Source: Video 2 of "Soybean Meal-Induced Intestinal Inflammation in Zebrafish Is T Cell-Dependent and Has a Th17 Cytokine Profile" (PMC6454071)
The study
The authors feed zebrafish larvae different diets and follow immune cells in the gut of living, transparent animals using fluorescent transgenic lines.

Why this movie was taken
To film the behaviour of lymphoid cells in the intestine of a Tg(lck:lck-eGFP) larva given a soybean meal-based diet (the authors' "inflammatory diet"). In this "naïve" feeding scheme, larvae get the experimental diet as their first food, from 5 to 9 days post fertilization. A companion movie shows a larva on a fishmeal-based control diet. Green is eGFP driven by lck, marking lymphoid cells; the paper does not say which green signals in the frame are cells and which are background. The grey image appears to be transmitted light. Single panel; larva anaesthetised, mounted in agarose and imaged by confocal microscopy. Frame interval, total duration and scale are not given.

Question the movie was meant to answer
How do the lck-labelled cells behave over time, in shape and position, in the intestine of a larva on this diet?

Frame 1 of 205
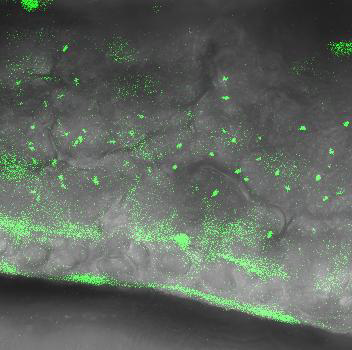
The intestine of a living larva, about 9 days old if it was filmed at the end of feeding, holds a few lymphoid cells whose behaviour on soybean meal is about to be followed. A folded epithelium one cell thick absorbs nutrients and separates food and microbes from the tissue beneath; the curved lines in the transmitted light are probably its folds. Lck is a Src-family kinase that relays T-cell receptor signals, so lck-driven GFP reports mainly T cells; in sorted adult spleen it also marked NK-like and a few myeloid-like cells (PMC5340972). Zebrafish T cells have begun leaving the thymus by 6 days (PMC6747487), but innate lck-positive cells could contribute too. In other work, a soybean meal diet made larval gut leakier and raised neutrophil numbers there, with saponin as the likely trigger (PMC7393261).

The best candidates for lymphoid cells are the few large eGFP bodies: two cut off by the limits of the view near the upper border, and a bright round one on the lower gut border with a faint arm along that border and a dim column toward the belly. Several dozen much smaller spots lie across the gut. They are only a fraction of the width of the round, cell-like profiles near the belly, so they are probably autofluorescent granules in the gut tissue. The speckled bands along the belly edge and lower gut border are probably autofluorescence too. A single frame cannot show which bodies move, nor whether the diet brought them here.

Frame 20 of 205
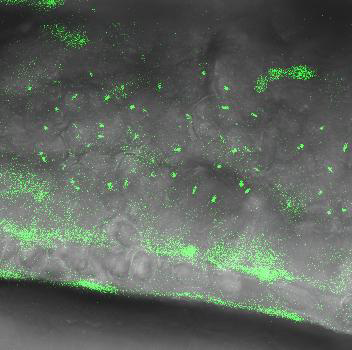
Two lymphoid cells are already crawling into the gut region from outside the view. Near the upper border at one end of the gut, an eGFP cell pushes a process into view, then draws the rest of its body in behind and stretches to about three times its width, with its front bending toward the belly. At the other end, a cell at the upper border extends a process toward the belly, and by the end a fainter elongated body lies apart from it, either a separate cell or a front whose link is out of focus. Pushing a front forward and pulling the body after it is what amoeboid cells do.

The tissue also moves, but differently. The small granules keep their spacing while the gut shifts toward the belly, farther at one end than the other. The belly edge moves much less, so the gut has slid or deformed inside the body wall, probably through smooth-muscle contraction, although slow settling of the larva could add to it. The granules therefore serve as markers of tissue drift.

A granule beside the sharp curved fold disappears together with the fold, and another becomes visible in the dark region; because the fold goes too, a change of focal plane explains this best. The round body on the lower border keeps its place in the tissue.

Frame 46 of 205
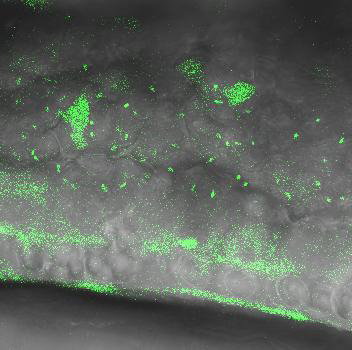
Lymphoid cells now crawl well into the gut region. One moves from the upper border toward the belly by two to three body lengths: it stretches into a strand with a thin waist, becomes a spindle, gathers itself, then extends again with a side protrusion. A second, which entered at the other end, travels about one stretched body length along the gut, draws in its long tail and rounds up. A fainter third, probably deeper or shallower, starts just ahead of the first and travels along the gut toward the second. Such stretching and retracting fits amoeboid migration; in mouse lymphocytes, actin protrusions that form and collapse help drive this movement, with myosin II thought to help retract the rear (PMC6581778).

The small granules keep their arrangement as these bodies pass and shift much less than the cells, so drift cannot explain the travel. The round profiles near the belly, which rearrange between frames and are about as large as the crawling cells, may be blood cells in a vessel. The bright body beside them moves only a little, with the tissue, and keeps a dim column toward the belly. Whether soybean meal drives this crawling needs the control.

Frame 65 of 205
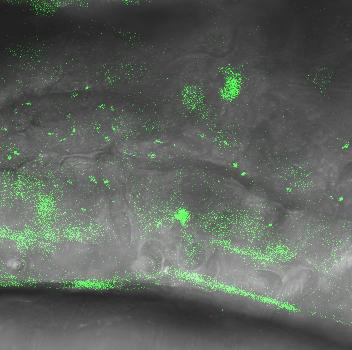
Lymphoid cells here are following two different behaviours: one travels while another probes in place. The travelling cell sends a process toward the belly, thins into a dim strand, bends alongside the curved tissue line and gathers into a compact body beyond it, about two body lengths from its start. The thinning and turning are probably the cell squeezing through a narrow gap, perhaps at a fold or tissue boundary; the dimming, before and after it gathers, suggests it also changed depth.

The second cell extends a tail-like process about one body length toward the belly, retracts it and then lengthens the opposite way, with little net travel. Such probing suggests local sampling or weak guidance, though no target is visible. The fainter cell stays nearby.

In the very last frame step the tissue jumps. The bright body is carried away from the belly by more than its own width and the belly edge arches inward, but only toward one end, so the tissue has been deformed rather than simply displaced, perhaps by a twitch or a contraction. The oval profiles keep changing position up to then, which supports their being blood cells.

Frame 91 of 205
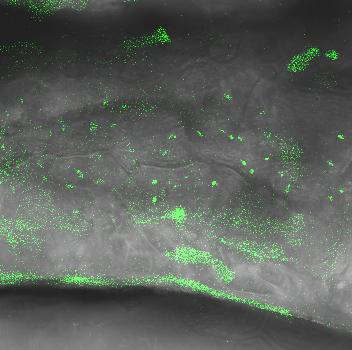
Several lymphoid cells are now migrating at once, and two of them pass tissue boundaries. The cell that had gathered beside the lower gut border pushes a small lobe through to its belly side; the lobe swells while the body above it shrinks away, so this is most probably one cell emptying itself through a narrow gap. It then lengthens, broadens with side protrusions and travels along the gut for two to three body lengths before bending toward the belly edge. The faint neighbour of the probing cell thins into a strand, crosses the curved fold and spreads into a diffuse patch beneath it. Mouse lymphocytes crossing vessel walls likewise take an hourglass shape (PMC6581778).

A further cell enters at the upper border and alternately stretches and shortens as it advances. The prober commits to travel as well, sending out a thin process with a swollen tip; a continuous thread joins the two at first and then fades, so the apparently separate tip is better explained by a tether than by a shed fragment.

Three crawlers head roughly the same way along the gut, far beyond the small shift of the granules. Tissue tracks or a chemical cue could do this; three cells cannot distinguish them.

The bright body stays put with one arm along the gut border and a dim column toward the belly, so it may be a sessile branched cell.

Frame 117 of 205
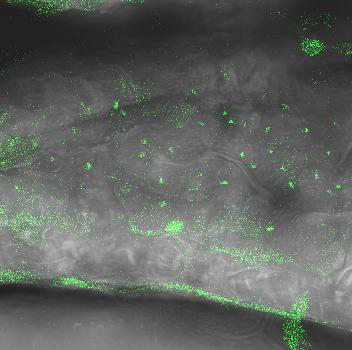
The crawling lymphoid cell near the belly tests several directions before committing to one. It spreads into a branched shape with processes toward the gut, along it and toward the belly, then withdraws the others and gathers into a rod. It arches, turns sharply and narrows where it meets the belly edge, and signal then builds up beyond the edge as it drains from inside. Competing fronts collapsing to one is typical of amoeboid steering, and the pinching suggests a tight passage. A fainter cell, probably the one that had crossed the curved fold, gathers into a column and crosses at nearly the same point earlier in the interval. Two cells using one spot suggests an existing opening or weak point. The line crossed is therefore probably an internal boundary, with fin fold or skin beyond, although overlap at different depths remains possible.

At the upper border, the prober and its separate-looking tip become one body again, supporting the tether. It then sends a second swollen process the other way across its body, on a thread that fades and is drawn back in, followed by more short processes, while its centre barely advances: it has returned to probing. Another crawler turns toward that border and disappears, weakening the idea of a shared heading.

The sessile cell keeps its arm along the gut and its dim belly-directed column, so no change of shape is established.

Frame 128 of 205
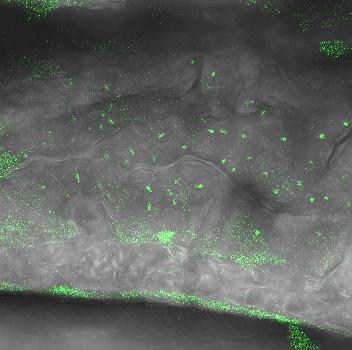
The lymphoid cell that had entered the tight passage now completes its crossing: its trailing part withdraws from inside the belly edge over the first half of the interval, leaving the whole cell beyond it. A rear that follows the front and lets go is what a cell pulling itself through a gap should do, so true passage looks likelier than overlap at different depths.

Meanwhile the gut slides along the body axis and slightly toward the belly, carrying granules and folds together, while new creases come into view. Gut contraction or whole-body drift could cause this. Against that background, a faint cell near the upper border first spreads in place and then travels along the gut severalfold farther than the granules, staying diffuse and so probably out of focus. The prober, still compact above the gut, moves the opposite way by a little more than one body length relative to the tissue, with a thin process extended ahead of it for much of the time. Crawling therefore continues without a common heading.

The sessile cell only rides with the tissue, keeping its arm along the gut border and its faint belly-directed column.

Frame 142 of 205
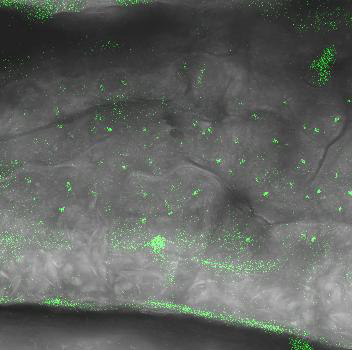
The lymphoid cell above the gut, the former prober, switches from pausing to crawling. It stays compact for roughly the first half of the interval, then stretches toward the belly into an irregular body nearly twice its earlier length, with its centre advancing less than one body length. The neighbouring granules barely shift and do not stretch, so this is probably renewed front protrusion before the rear catches up. The faint cell near the upper border keeps moving away from the gut and soon leaves view or focus.

The sessile cell rides with the tissue. Its arm along the gut and its dim belly-directed column look sharper in some frames than others but persist in place, so focus and noise explain these changes as well as probing would.

The gut slides along the body axis and tilts slightly, the belly edge moves outward, and the fold creases darken, suggesting contraction or a change of posture. The cell beyond the belly edge is carried outward with it and partly out of view, so its displacement is not evidence of further crawling.

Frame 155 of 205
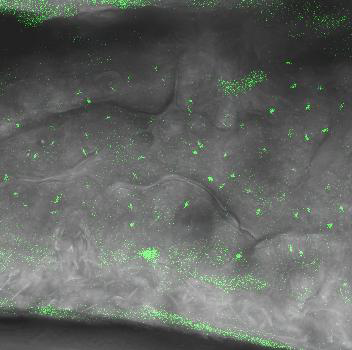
The lymphoid cell above the gut now turns its stretch toward the belly into real travel. Its belly-side end bends into a foot pointing along the gut, the rest of the cell swings in behind, and the body narrows to a thin waist between a small front lobe and a larger rear before joining up again as a rod. This supports the earlier reading of front protrusion before the rear catches up. The cell ends about one and a half stretched body lengths along the gut beyond what tissue drift explains, moving fastest mid-interval and slowing at the end, and it is now heading back the way it had come when it last travelled far. The waist could mark a narrow gap, or simply the front outrunning the rear.

The sessile cell stays anchored in the drifting tissue, with its arm along the gut still present and the belly-directed column now very faint. All labelled cells have dimmed by this stage, so fading from light exposure is as likely as withdrawal of the column.

The gut slides toward the belly, a crease deepens and granules appear above it, suggesting tissue roll or a focal change. The cell beyond the belly edge is carried out of view.

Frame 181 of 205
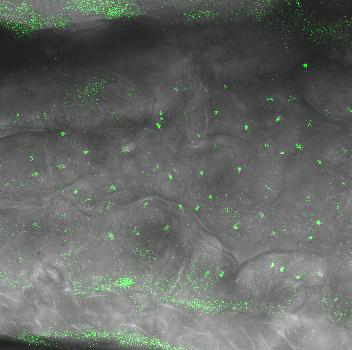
The lymphoid cell above the gut keeps crawling and gets past the upright fold that lay in its path. It first shortens into a broad body, then stretches along the gut with a faint leading part, and its advance slows as that front reaches the fold. The cell then straddles the crease as a patchy, elongated shape, gathers on the far side and continues quickly, ending roughly two and a half stretched body lengths beyond what tissue drift explains. Stretching, slowing and then speeding up would fit a lymphocyte working past an obstacle. However, the cell ends dim and diffuse, so it has probably changed depth relative to the focal plane and may have passed over or under the fold rather than through it.

The sessile cell rides with the tissue and its arm along the gut persists; its outline varies no more than before. The gut and belly edge now shift outward together by similar amounts, more at one end, and the fold's outline changes. Settling or rolling of the larva therefore explains this drift better than gut contraction alone.

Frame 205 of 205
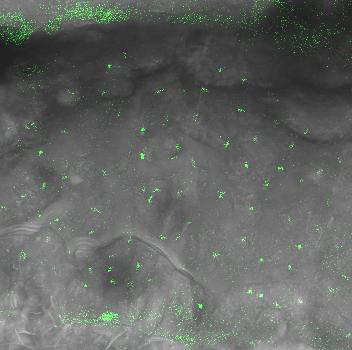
The migrating lymphoid cell that had passed the upright fold leaves the focal plane, and no other cell clearly crawls here. Its diffuse signal weakens and is lost early, soon followed by the fold itself, so a depth change explains the loss better than cell death. A faint patch later appears farther along the gut near the upper border and could be the same cell, but the link cannot be traced.

The sessile cell stays anchored as the tissue carries it toward the belly, keeping a weak arm along the gut, while its belly-directed column is hardly detectable. Folds and granules move the same way by unequal amounts, new creases appear and the belly edge leaves view, which supports rolling or settling of the larva.

Overall, the lymphoid cells alternate pausing, probing and amoeboid travel without a lasting shared heading, while one mainly stays put. This resembles tissue surveillance. The fishmeal companion also shows cells changing shape, mostly in place, and one that travels, so crawling by itself cannot be credited to soybean meal.

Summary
In the intestine of a soybean-meal-fed larva, a few large lck-labelled lymphoid cells crawl through living tissue that is itself shifting. The many small spots keep their arrangement and are probably autofluorescent granules, useful as markers of drift. The crawlers stretch, thin, retract and round up, as amoeboid cells do, probably using actin protrusion and myosin contraction. Two entered the gut region by frame 20. One then most probably crossed the whole field: from the upper border past a tissue line (frames 46–65), through the lower gut border as an emptying hourglass (70–76), along the belly side, and out across the belly edge, its rear following (111–123). A fainter cell passed the curved fold (80–86) and probably crossed the belly edge at nearly the same point just before it (94–103). A third reversed heading twice: it travelled in, probed (46–65), moved back (65–91), probed again, then travelled the first way once more past an upright fold (142–181) and left focus. One bright body near the lower gut border stayed anchored throughout. The tissue jumped abruptly at frame 65, and late drift of gut and belly edge together (155–205) suggests that the larva rolled or settled.

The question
The movie answers the question partly. Individual lck-labelled cells change shape repeatedly and move one to several body lengths beyond tissue drift, alternating travel with pausing or probing (frames 12–181). They show no lasting common heading and do not gather at one site, though two use the same exit across the belly edge. At least one bright, presumed lymphoid cell stays in place. Drift, focal changes and steady fading break the tracks, and without a time or length scale, speeds cannot be given. The cells' identity and tissue layer are also uncertain. In the fishmeal companion, which likewise fades, two cells mostly change shape in place and one travels more than a body length, so crawling is not confined to the soybean diet. With one larva per diet, different fields of view and no scale, the movies cannot show whether soybean meal makes cells more mobile.

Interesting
Two cells narrow and cross the belly edge at almost the same point, one after the other (frames 94–123). This may be an existing opening between the gut region and the fin fold or skin, or the second cell following the first. I am moderately confident of the crossings, but not of the destination. Three-dimensional imaging with labelled membranes and vessels, and blocking myosin contraction, would test route and mechanism.

The anchored body keeps one arm along the gut border and a dim column toward the belly from the start; both fade slowly with the rest of the signal, and I see no convincing probing. It could be a resident, innate-like lymphoid cell or a non-lymphoid autofluorescent cell. I am confident that it is sessile, but unsure of its type. Spectral imaging with T-cell and innate lymphoid markers would test this.

One cell's swollen tips twice looked detached and then rejoined its body (frames 84–93 and 101–108), after a thread between them had been visible. A thin tether is likely, although meeting a second cell is possible. A membrane reporter, fast z-stacks and mosaic labelling would distinguish them.

